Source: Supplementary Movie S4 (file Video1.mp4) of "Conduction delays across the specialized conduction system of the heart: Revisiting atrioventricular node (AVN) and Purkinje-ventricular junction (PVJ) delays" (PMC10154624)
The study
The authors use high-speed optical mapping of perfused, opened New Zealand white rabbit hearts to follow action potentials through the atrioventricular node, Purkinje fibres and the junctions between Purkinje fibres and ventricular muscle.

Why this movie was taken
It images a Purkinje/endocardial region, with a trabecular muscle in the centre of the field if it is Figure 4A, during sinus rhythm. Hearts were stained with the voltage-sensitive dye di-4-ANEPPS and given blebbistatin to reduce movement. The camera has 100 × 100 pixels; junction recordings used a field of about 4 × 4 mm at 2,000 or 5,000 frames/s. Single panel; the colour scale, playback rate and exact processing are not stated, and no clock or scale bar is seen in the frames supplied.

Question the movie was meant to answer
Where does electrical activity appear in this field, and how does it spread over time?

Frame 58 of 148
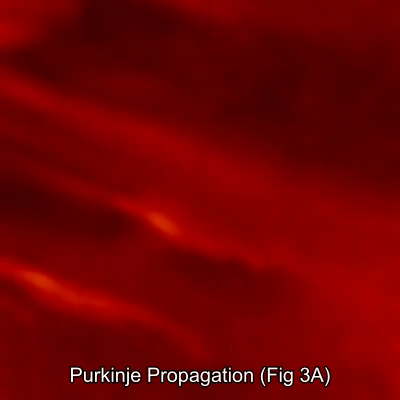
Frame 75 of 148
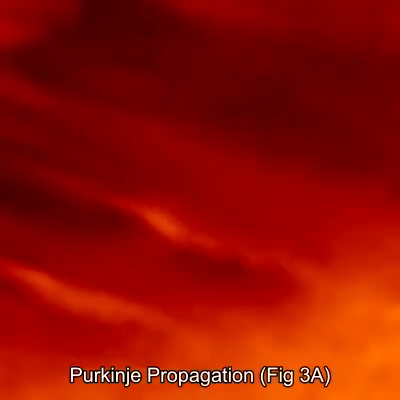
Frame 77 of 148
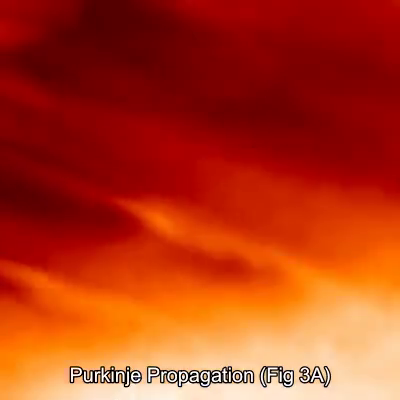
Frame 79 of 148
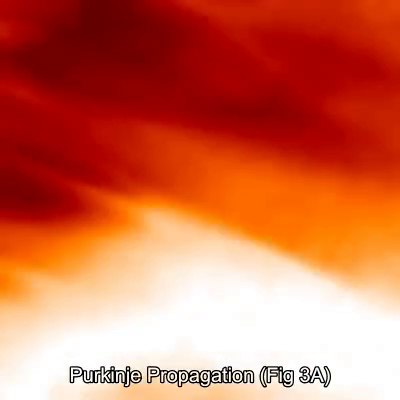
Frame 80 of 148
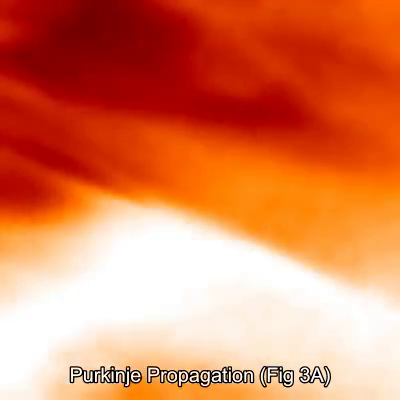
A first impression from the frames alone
Two activations follow the same path at nearly the same pace, with a lag that does not grow. Seen: the weak wave (about 50-58) and the strong crest (about 85-91) travel from far to near along the same band, about 32 frames apart by the earlier notes. Established: Purkinje tissue normally conducts much faster than working muscle, so independent muscle conduction should fall behind. Inference: the muscle may be triggered at several points along the cable, may rise from depth, or may conduct unusually fast. If the lag is fixed, the two waves have equal velocity whatever the frame rate or scale.

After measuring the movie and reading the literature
Two heart waves match only on average
In one beat of one rabbit heart, a faint Purkinje signal and a later muscle signal run the same way along a small muscle strand about 31 frames apart, but the faint wave slows along the way and the muscle wave moves at the speed of nearby muscle, so the matching pace is only an average and does not show that one drives the other.

No test of cause is possible here: there is one beat, no cut cable, no pacing and no view of depth. What can be tested is timing.

In an opened rabbit heart, Purkinje fibres carry the impulse ahead of working muscle. Here a faint wave crosses a muscle strand from right to left around frames 50-58, and a strong crest follows around frames 85-91. The first reader saw equal speeds and a fixed lag, and suggested repeated triggering along the cable, excitation from depth or fast muscle.

Both waves are real. Over 32 columns the peak lag averages 31.5 frames, SD 0.64, with no significant overall trend. On average the observation stands, on the crest's own line.

Locally it does not. The faint wave slows about three- to fourfold from the right third to the left third under three timing methods and two lines, and the order holds in every added-noise repeat. The crest peak stays near 0.06 frame/px on its own line, so the lag grows, then shrinks. Several measurements limit this reading: the slowing is strongest where the faint wave is weakest, the half-rise crest is uneven, a parallel line gives a backward crest at the left, and whole-band lag slopes range from -0.040 to +0.012 with line.

The crest speed, about 18 px/frame, lies within the 14-20 px/frame of three surrounding patches. The strand's muscle fires after tissue on both sides in 32 of 32 columns. Prompt triggering along a local cable predicts the reverse. The simplest account is that the cable passes without exciting the strand, and the ventricular wave later enters from the right. The entry point and the insulation are inferred, not seen.

Figure 4A's axis puts the peaks about 34 ms apart, giving about 1 ms per frame. That lag is well beyond the reported 2-13 ms junction delays, so it should not be read as a local junction delay. The crest is then about 0.7 m/s, and the faint wave averages 0.9 m/s.

One other movie could test the rule, and it went against it: in Video5, over 60 of 60 rows, the strip fires almost at once while muscle climbs the opposite way, so the lag changes from about 43 to 93 frames (Figure 5).

The authors already say the fibres in Figure 4A do not immediately trigger adjacent muscle and may lack junctions there. Only the lag profile is unreported, in one beat of a filtered, rescaled movie. It is an ordinary result.

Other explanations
1. Muscle triggered at several points along the cable after a fixed delay: about 8%. For: small lag range, no significant whole-band trend. Against: strand later than both sides in 32 of 32 columns; lag grows then shrinks; about 31 ms is far beyond the paper's 2-13 ms. Not excluded.
2. Excitation rising from depth, so surface speed is only apparent: about 12%. For: the strong signal in the strand has two components (about 84-87 and 88-91), so sources mix. Against: crest speed matches nearby lateral spread. Untestable in a 2D movie.
3. Unusually fast muscle: about 2%. Against: crest is within the range of 3 of 3 surrounding patches.
4. Equality produced by processing or line choice: about 8%. For: 13 ms filter, per-pixel scaling, lag slope changes sign between lines. Against: both waves and their shared direction survive three timing methods.

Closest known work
PMC10154624 (source, opened): nearest result. Same recording, two upstrokes and insulated-cable reading. Left as new: only the lag and slopes against distance, in one beat.
PMC12089142 (opened, passages only): rabbit mapping and model; anterograde junction delay set at 5-8 ms, not all junctions active at rest. Differs: no trabecular lag profile in the passages read.
PMC8288482 (opened, passages only): rabbit Purkinje remodelling; no such profile in the passages read.
PMC7312736 (not opened, abstract opening only): canine false tendons; a lead.

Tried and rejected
Weak-wave ridge and parallel lines: peak lag slopes -0.040 to +0.008 frame/px, because the left half mixes two components. Half-rise: lag grows slightly, 0.009-0.010 frame/px (significant); contaminated by the earlier component. Two-Gaussian fits hit their bounds in the 3 rightmost of 32 columns and were dropped. Doublet detection in Video2 and Video3 was noisy. My first Video5 tracking left the strip in the lower rows; it was redone by following the edge, 60 of 60 rows, and replaces it. On the line 5 px above the crest line the late peak in the left third runs backwards or slows by peak and centroid (-0.014 and -0.012 frame/px), so crest steadiness holds only on its own line.

